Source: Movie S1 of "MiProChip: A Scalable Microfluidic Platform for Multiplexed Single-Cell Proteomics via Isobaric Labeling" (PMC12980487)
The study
The authors build a PDMS microfluidic chip that isolates single cells and prepares their proteins for mass spectrometry. Each module has 12 single-cell units and one 100-cell carrier unit.

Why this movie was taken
It is part of the basic testing of the cell-loading step. Human non-small cell lung cancer PC9 cells, apparently untreated, are pushed in suspension (125 or 250 cells/µL; the paper gives both) into chambers pre-filled with PBS, at 3–6 psi. Imaging is bright-field, with no fluorescent marker. The single-cell chambers contain capture pillars, but nothing in the frames is labelled as such. The view differs between the first frame (number 3) and the last (number 12); these are probably chamber numbers. A clock in seconds is printed, 0.00 s at first and 2.63 s at last; it may restart when the view changes. No scale bar is shown.

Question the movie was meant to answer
What happens to cells flowing into each chamber, does any stay, how many, and when?

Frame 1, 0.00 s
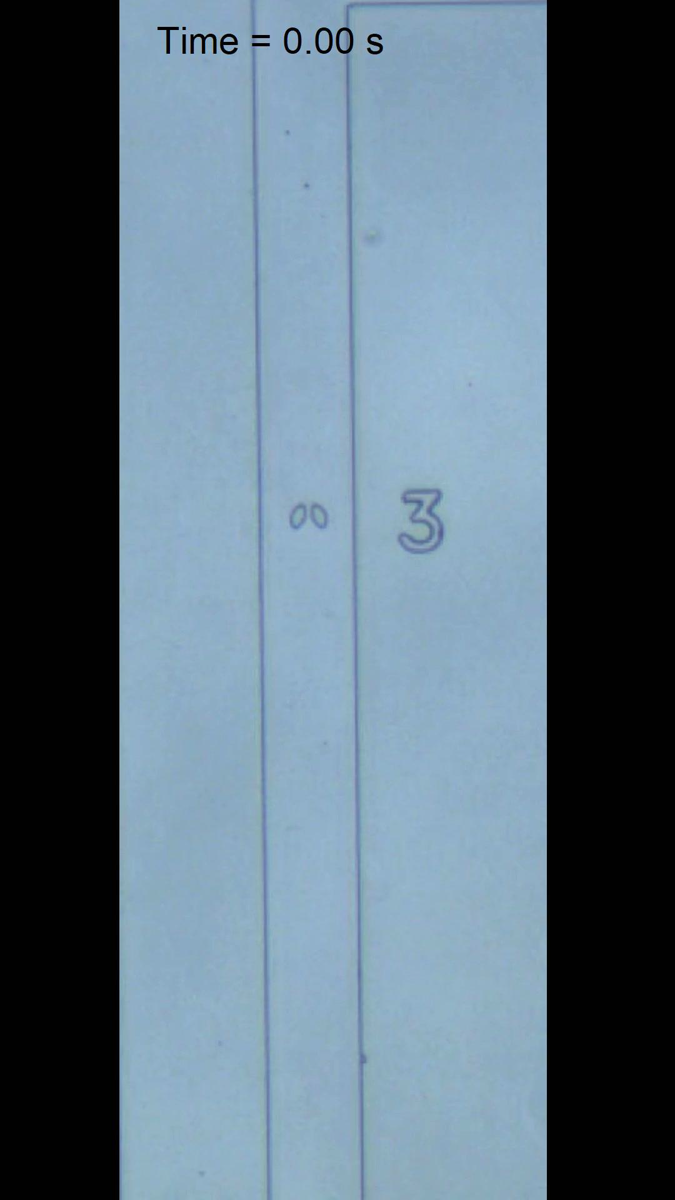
The system is a suspension of PC9 cells, an EGFR-mutant human lung adenocarcinoma line, carried by pressure-driven flow into a PBS-filled chamber. PC9 cells normally spread on a surface. Once detached, such cells generally round up under the tension of their actomyosin cortex and drift passively with the fluid. On a timescale of seconds there is little chance for integrin adhesion to hold them, so retention should depend on mechanics: cell size, the stiffness of cortex and nucleus, and the drag pressing a cell against an obstacle. The two small ovals in the channel beside the 3 are probably the capture pillars, since they form a matched, mirror-tilted pair with a narrow gap. They converge toward one end, so a cell arriving at the wider mouth could lodge there, too large to squeeze through, while fluid still passes through the gap and along both sides. A seated cell might then partly block the gap and steer later cells around it, favouring one cell per chamber.

The experiment asks whether that happens. At 0.00 s the trap appears empty: no rounded cell sits between or against the pillars, and none is recognisable in the channel. The few specks look too small, relative to the pillars, to be intact cells. A single frame cannot show whether flow has begun.

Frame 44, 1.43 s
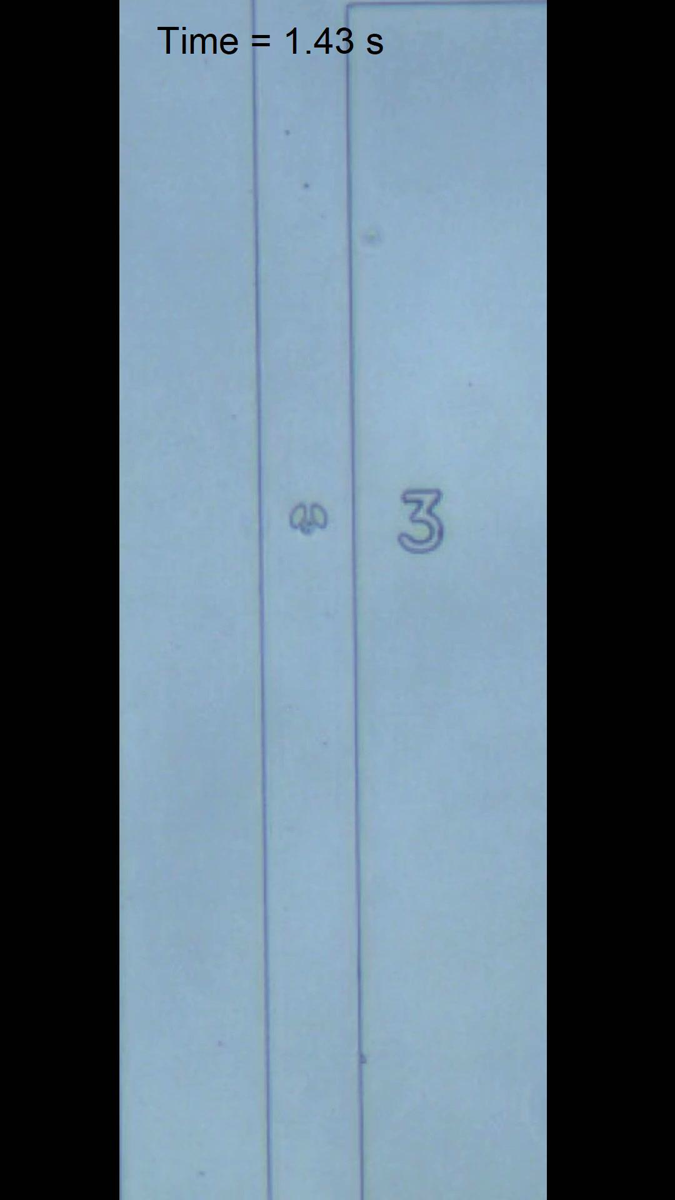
A single cell has probably just reached the trap, and its approach shows which way the fluid runs. At 1.23 s a rounded body enters on the mouth side, at the far end of the view; by 1.30 s it is near the channel's midline, a little over twenty of its own diameters from the pillars and drawn out along the flow; and at 1.37 s a body sits between the pillars at their wider mouth, partly pushed into the gap, while the channel behind it is clear. Flow therefore carries cells into the mouth, as the funnel idea requires, although the last stretch falls between two camera images.

The cell seats within about 0.07 s of being seen in open channel, which leaves no time for integrin adhesion to hold it. Contact is probably mechanical: drag presses the cell against the pillars while its cortex and nucleus resist squeezing through. The body looks slightly lobed, which could mean the cell is deforming into the gap, but blebbing, a small doublet or overlap with the pillar edges would look similar at this resolution. It has stayed only to 1.43 s so far, so it must hold longer to count as captured.

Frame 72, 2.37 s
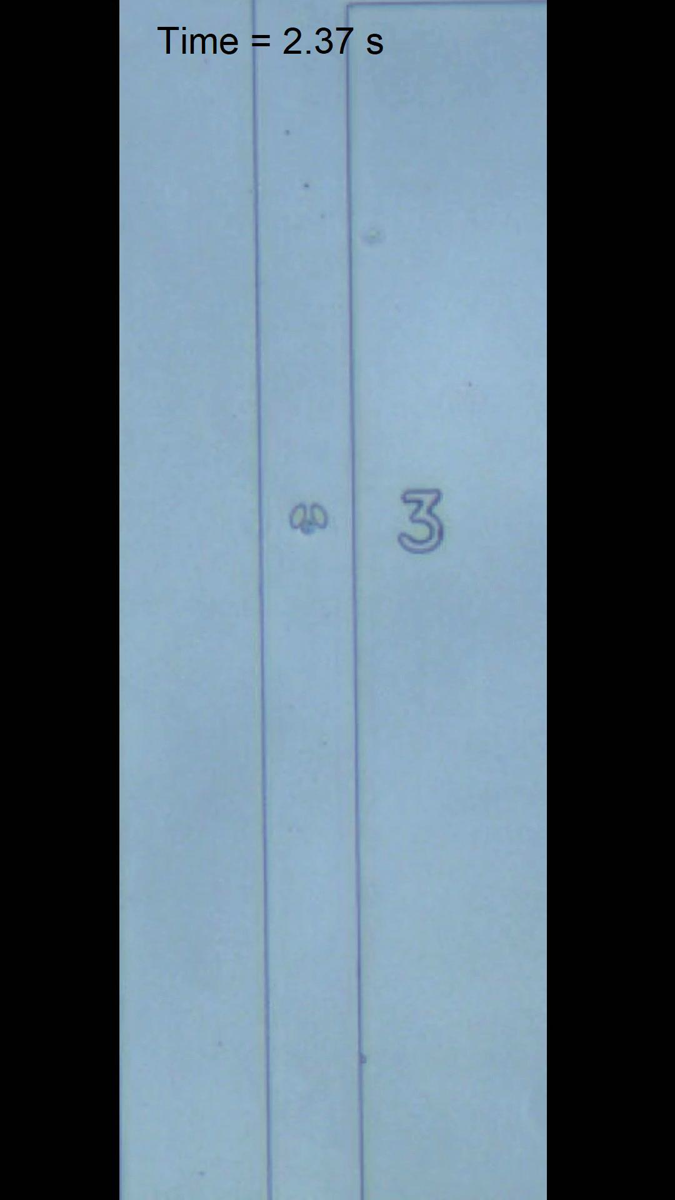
The cell is now held rather than slipping through: it has stayed at the wider mouth of the pillars for 1.00 s since it was first seen there, with no clear advance into the gap or further change in shape. Its cortex and nucleus are probably balancing the drag on it, so any deformation on arrival was quick and has since largely stopped. Slow viscoelastic creep too small to resolve remains possible. Even nascent integrin adhesions turn over on the scale of minutes (PMC7746844), so mechanical retention still fits best.

A second body, probably another PC9 cell, then tests the occupied trap. It comes in along the channel's midline on the mouth side at 1.50 s, is much nearer at 1.57–1.60 s, smeared along the channel by its speed, and lies directly behind the seated cell at 1.63–1.67 s. By 1.70 s it is gone and only the first cell remains. Between images it covers nearly twenty cell diameters, or roughly 250 diameters per second. This confirms flow from mouth to narrow end and shows that a filled trap did not hold a second cell, as expected if the seated cell diverts flow around itself. Which side it passed on was not caught, and one event cannot establish diversion as the rule.

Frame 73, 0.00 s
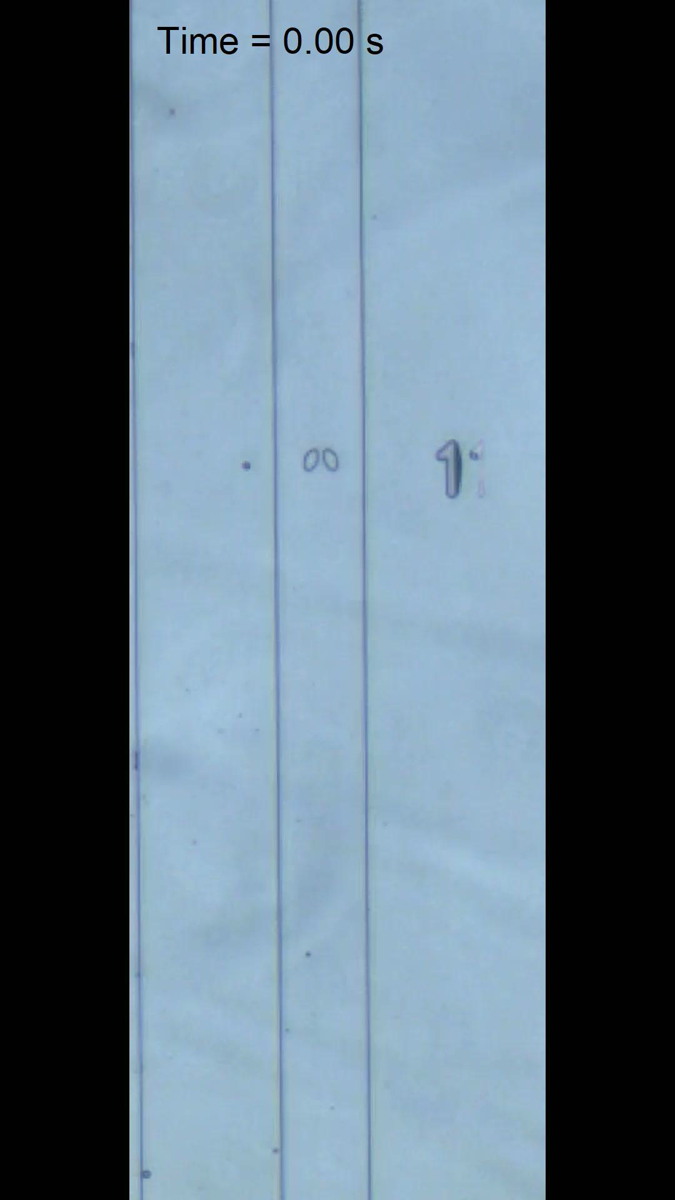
The movie now starts a separate capture trial in another chamber, so the empty trap does not mean the PC9 cell in chamber 3 escaped. That cell was still seated in the last view of its pillars, and its later fate is not shown. The clock has restarted, and the chamber label begins with a clear 1 followed by a faint, partly outlined digit that looks like a second 1, so this is probably a unit numbered 11.

Here a similar pillar pair stands with nothing lodged in its gap or mouth, and no intact cell is recognisable in the channel. The specks are much smaller than the cell held in chamber 3, so debris is likelier. At 125–250 cells/µL, each cell has on average 4–8 nL of fluid to itself, so arrivals should be sparse and irregular. Cells also differ in size and stiffness, so a second capture would test whether the mechanical hold works beyond one favourable cell. Flow cannot be judged from this frame.

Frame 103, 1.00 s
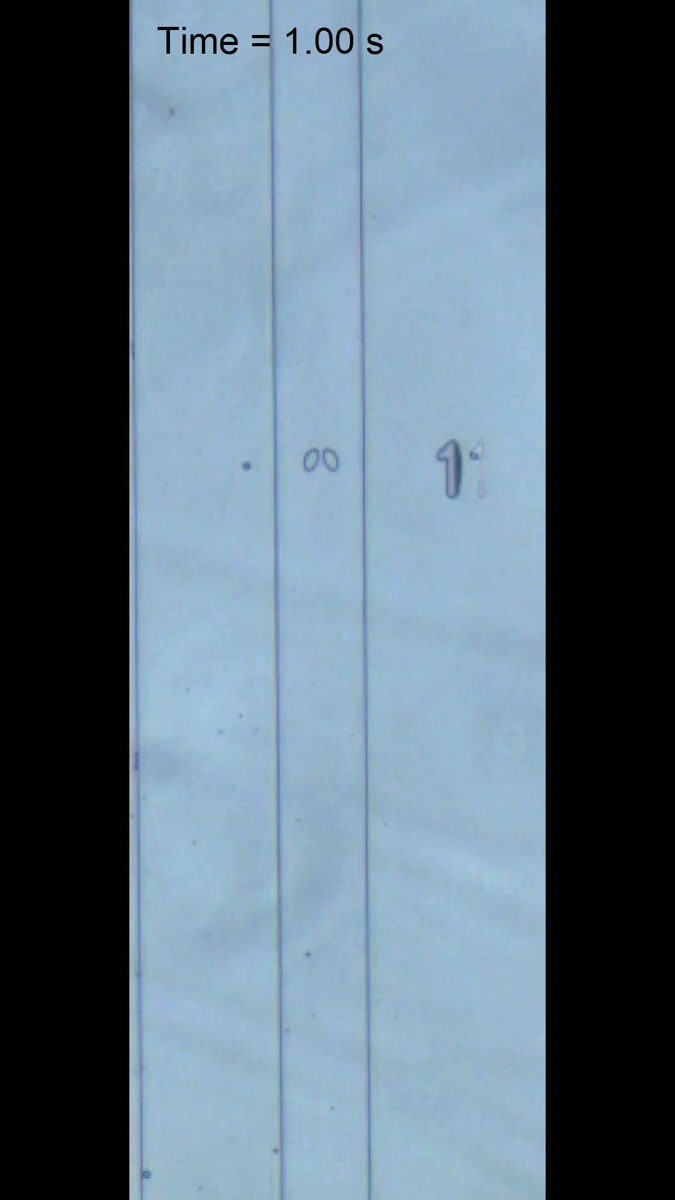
The second chamber is still waiting for its first cell. Its pillar gap and mouth stay empty through 1.00 s, and no intact PC9 cell is recognisable in the channel. This delay doesn't yet suggest a failed trap: chamber 3 was also empty at this point and gained its cell only after 1.20 s, and a dilute suspension should deliver cells at irregular intervals.

The specks, including those within the channel outline, hold their positions throughout. That strengthens the debris reading, because particles suspended in a moving fluid should drift; these are probably stuck to the chip or lie outside the fluid layer. They therefore cannot tell us whether the PBS is flowing, and slow or absent flow would look the same as flow carrying no cells. A fast cell could also have slipped past unseen, given how briefly the second body was visible in chamber 3, but none has been retained.

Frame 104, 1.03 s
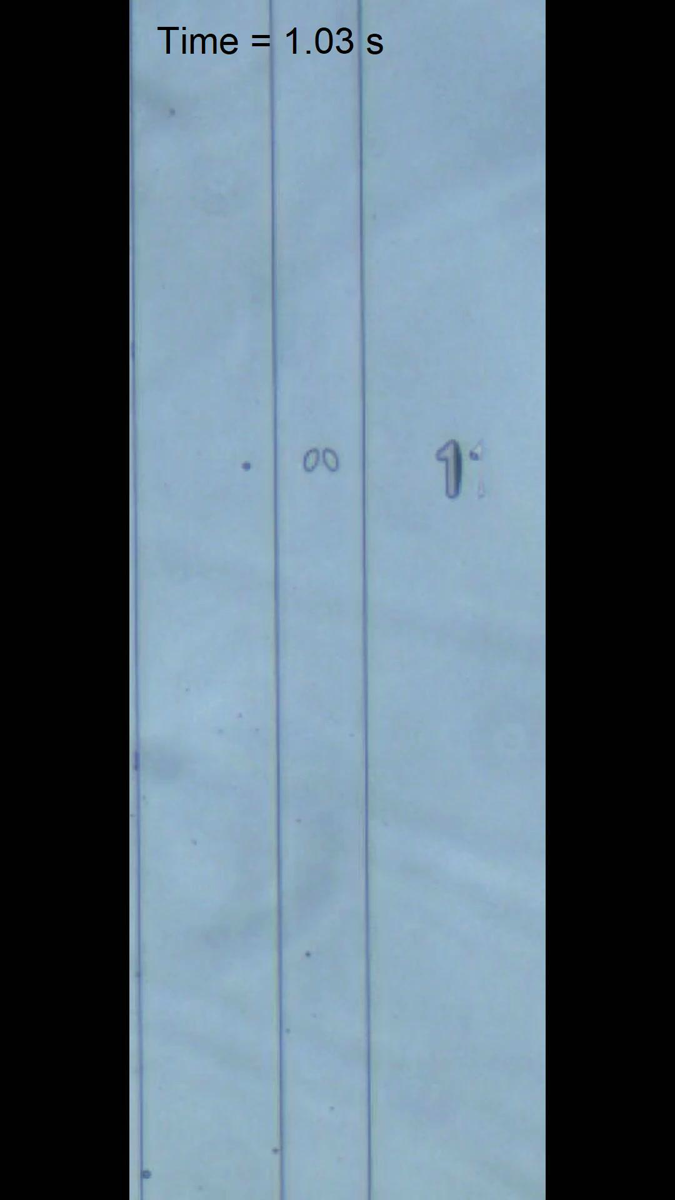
The second chamber did not visibly change in this 0.03 s step. No PC9 cell sits in the pillar mouth or gap, and none is recognisable elsewhere in the channel, so the trap is still waiting. The small specks inside the channel outline keep their places, as expected for debris fixed to the chip or outside the fluid layer.

So short an interval says little about the trap itself: with a dilute suspension, most moments should pass without a cell in view, and an empty trap has had nothing to hold. The wait is therefore probably set by cell supply rather than by failed retention, though the frames still cannot show whether fluid is moving here.

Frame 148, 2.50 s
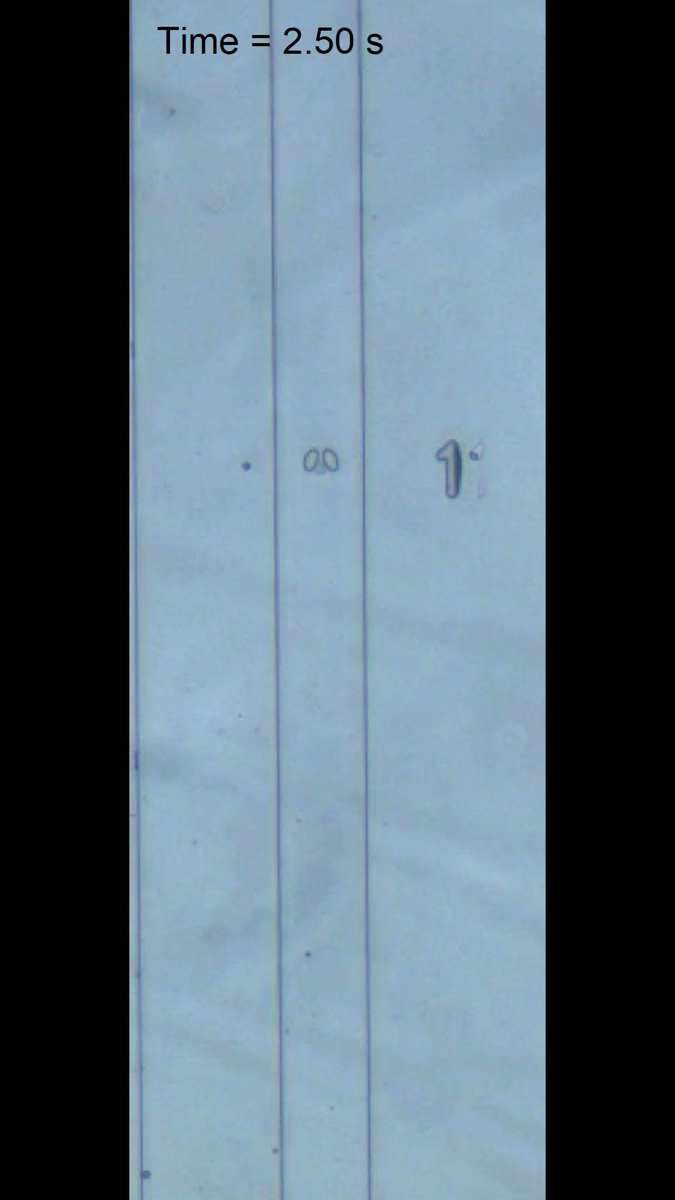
The second chamber has now probably captured its own PC9 cell: the pillar mouth is empty at 1.47 s, holds a small body at 1.50 s, and still holds it at 2.50 s with no clear advance. This repeats the chamber 3 result, with 1.00 s of holding, so the mechanical grip is not a single lucky case. Drag probably seats the cell while its cortex and nucleus resist passage.

The cell arrives as part of a burst. At 1.50–1.53 s a larger, elongated body, perhaps a doublet or clump, already lies beyond the narrow end, off the midline. It was not in view at 1.47 s, so if it came from the mouth side, as in chamber 3, it crossed the whole view within about 0.07 s; whether it passed the trap before or after the trap filled cannot be told. At 1.57–1.60 s two more bodies follow each other near the midline on the mouth side, within about a dozen cell diameters of the seated cell, and both are gone by 1.63 s. Another appears farther back on the mouth side at 1.77–1.80 s and is gone by 1.83 s. None of these stays, so the occupied trap let at least three later bodies go by, fitting flow diversion, although their paths around the pillars were not caught. In other slit traps, a seated cell likewise cuts off the flow through the trap and later cells bypass it (PMC6187229).

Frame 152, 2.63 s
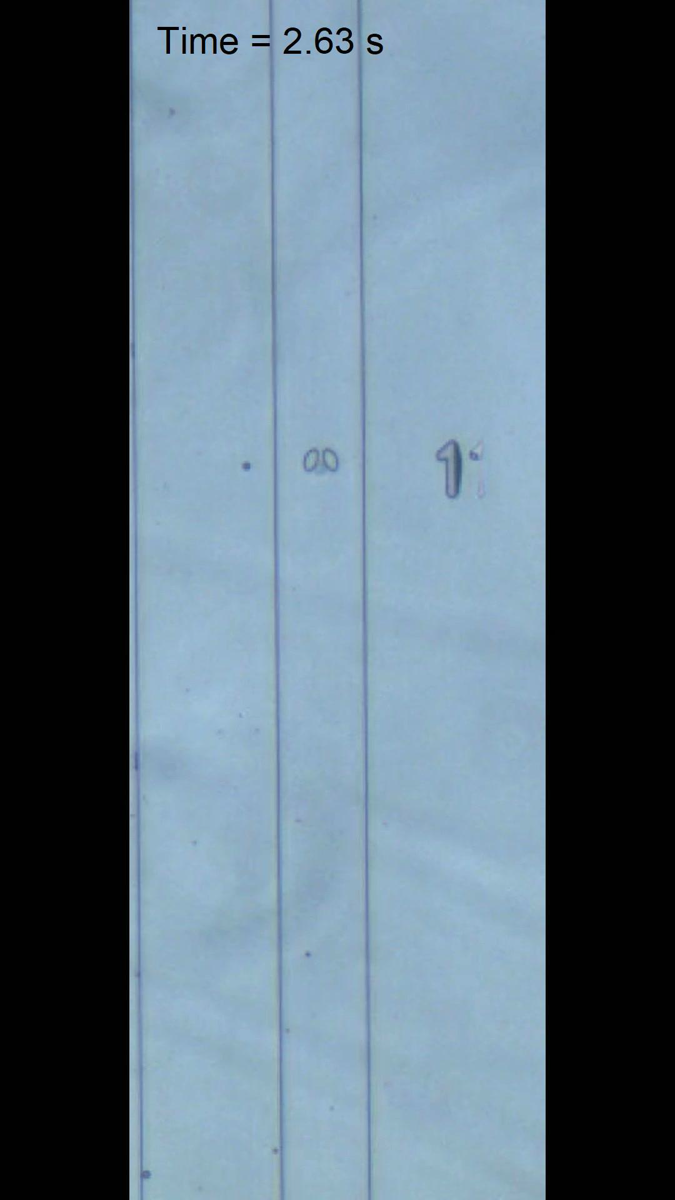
The second chamber did not visibly change over this 0.13 s: the probable PC9 cell keeps its place in the pillar mouth, with no clear advance into the gap, and no other cell passes or joins it. Its hold now reaches about 1.1 s since it was first seen at 1.50 s, which favours stable seating over slow squeezing through. No moving body is recognisable in this interval, so the frames cannot show whether drag still presses on the cell or flow has eased.

So far, each of the two chambers has retained one recognisable cell, arriving between 1.33 and 1.37 s in chamber 3 and between 1.47 and 1.50 s here, while other bodies did not stay. That fits a mechanical trap that fills once and then lets later cells by. Two trials of seconds cannot give a capture rate or show whether the cells stay intact, and a tight doublet could still pass for one cell.

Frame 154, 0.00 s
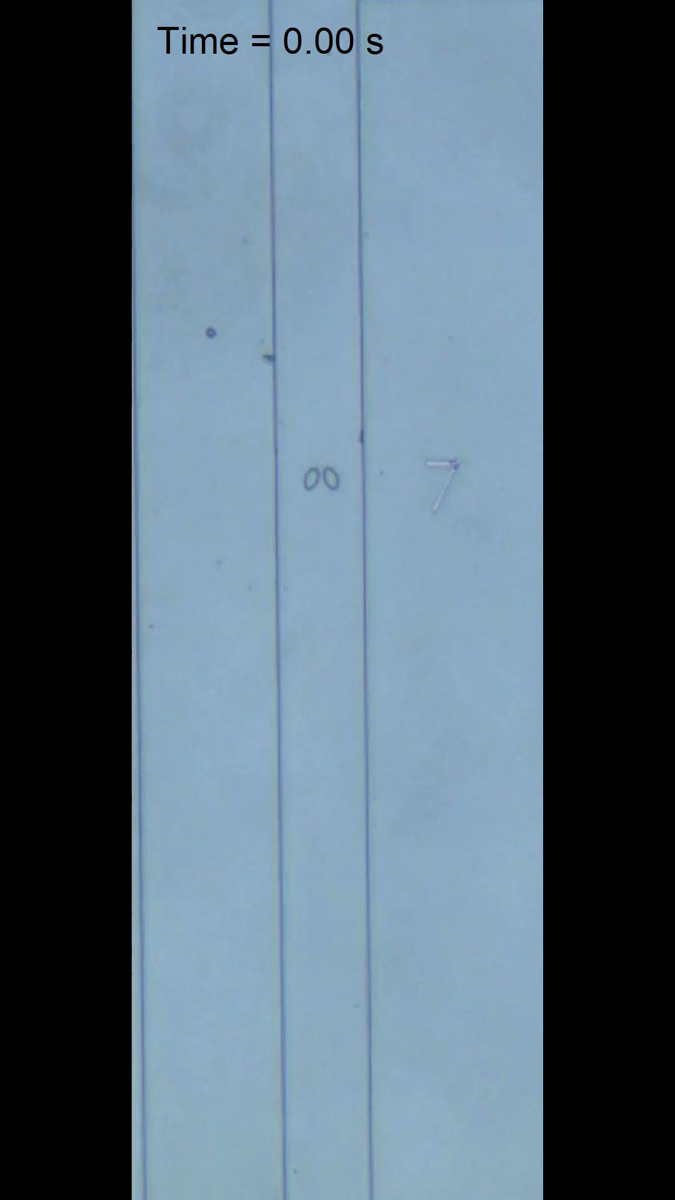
The movie now begins a third capture trial, in chamber 7, with an empty trap waiting for a PC9 cell. The previous chamber, whose label reads as probably 11, kept its cell seated in the pillar mouth through 2.67 s, so the empty pillars here do not mean that cell was lost.

The chamber 7 pillars show a clear gap and mouth, without the small body that marked the seated cell in the previous chamber, and no intact cell is recognisable in the channel. A rounded body lies outside this channel and a dark fleck sits on its wall. Neither is in the trap, and both are probably debris, though the rounded one could be a stray cell. If capture is set mainly by drag and cell stiffness, the next adequately sized cell should seat here too. One frame cannot show flow.

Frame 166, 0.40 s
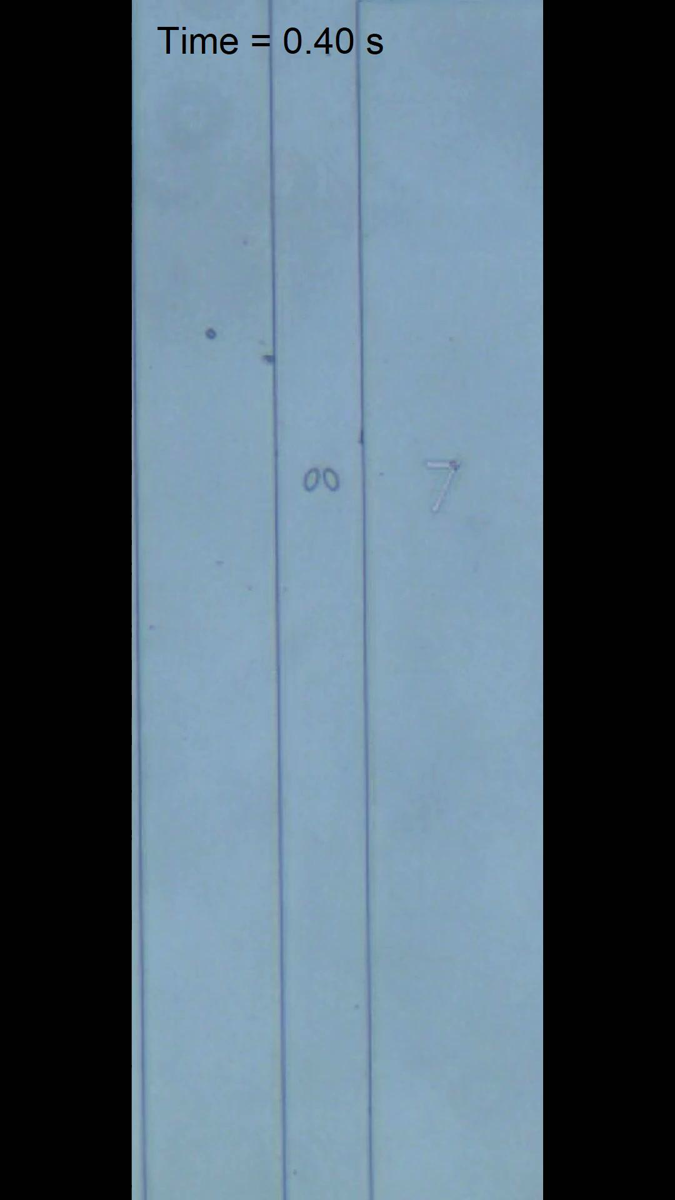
The third chamber is still waiting for a PC9 cell: its pillar mouth and gap stay empty from 0.00 to 0.40 s, and no intact cell is recognisable anywhere in the channel. This wait is not unusual, since the two earlier traps also stayed empty for more than a second before filling, and a dilute suspension should deliver cells irregularly. The trap itself has not yet been tested here.

The rounded body outside the channel holds its position throughout, as does the fleck on the wall. A suspended cell under flow should drift, so the rounded body is probably debris on the chip or, less likely, a stray cell stuck or lying in still fluid; either way, it is not a candidate for this trap. With no moving body in view, the frames cannot show whether PBS is flowing yet.

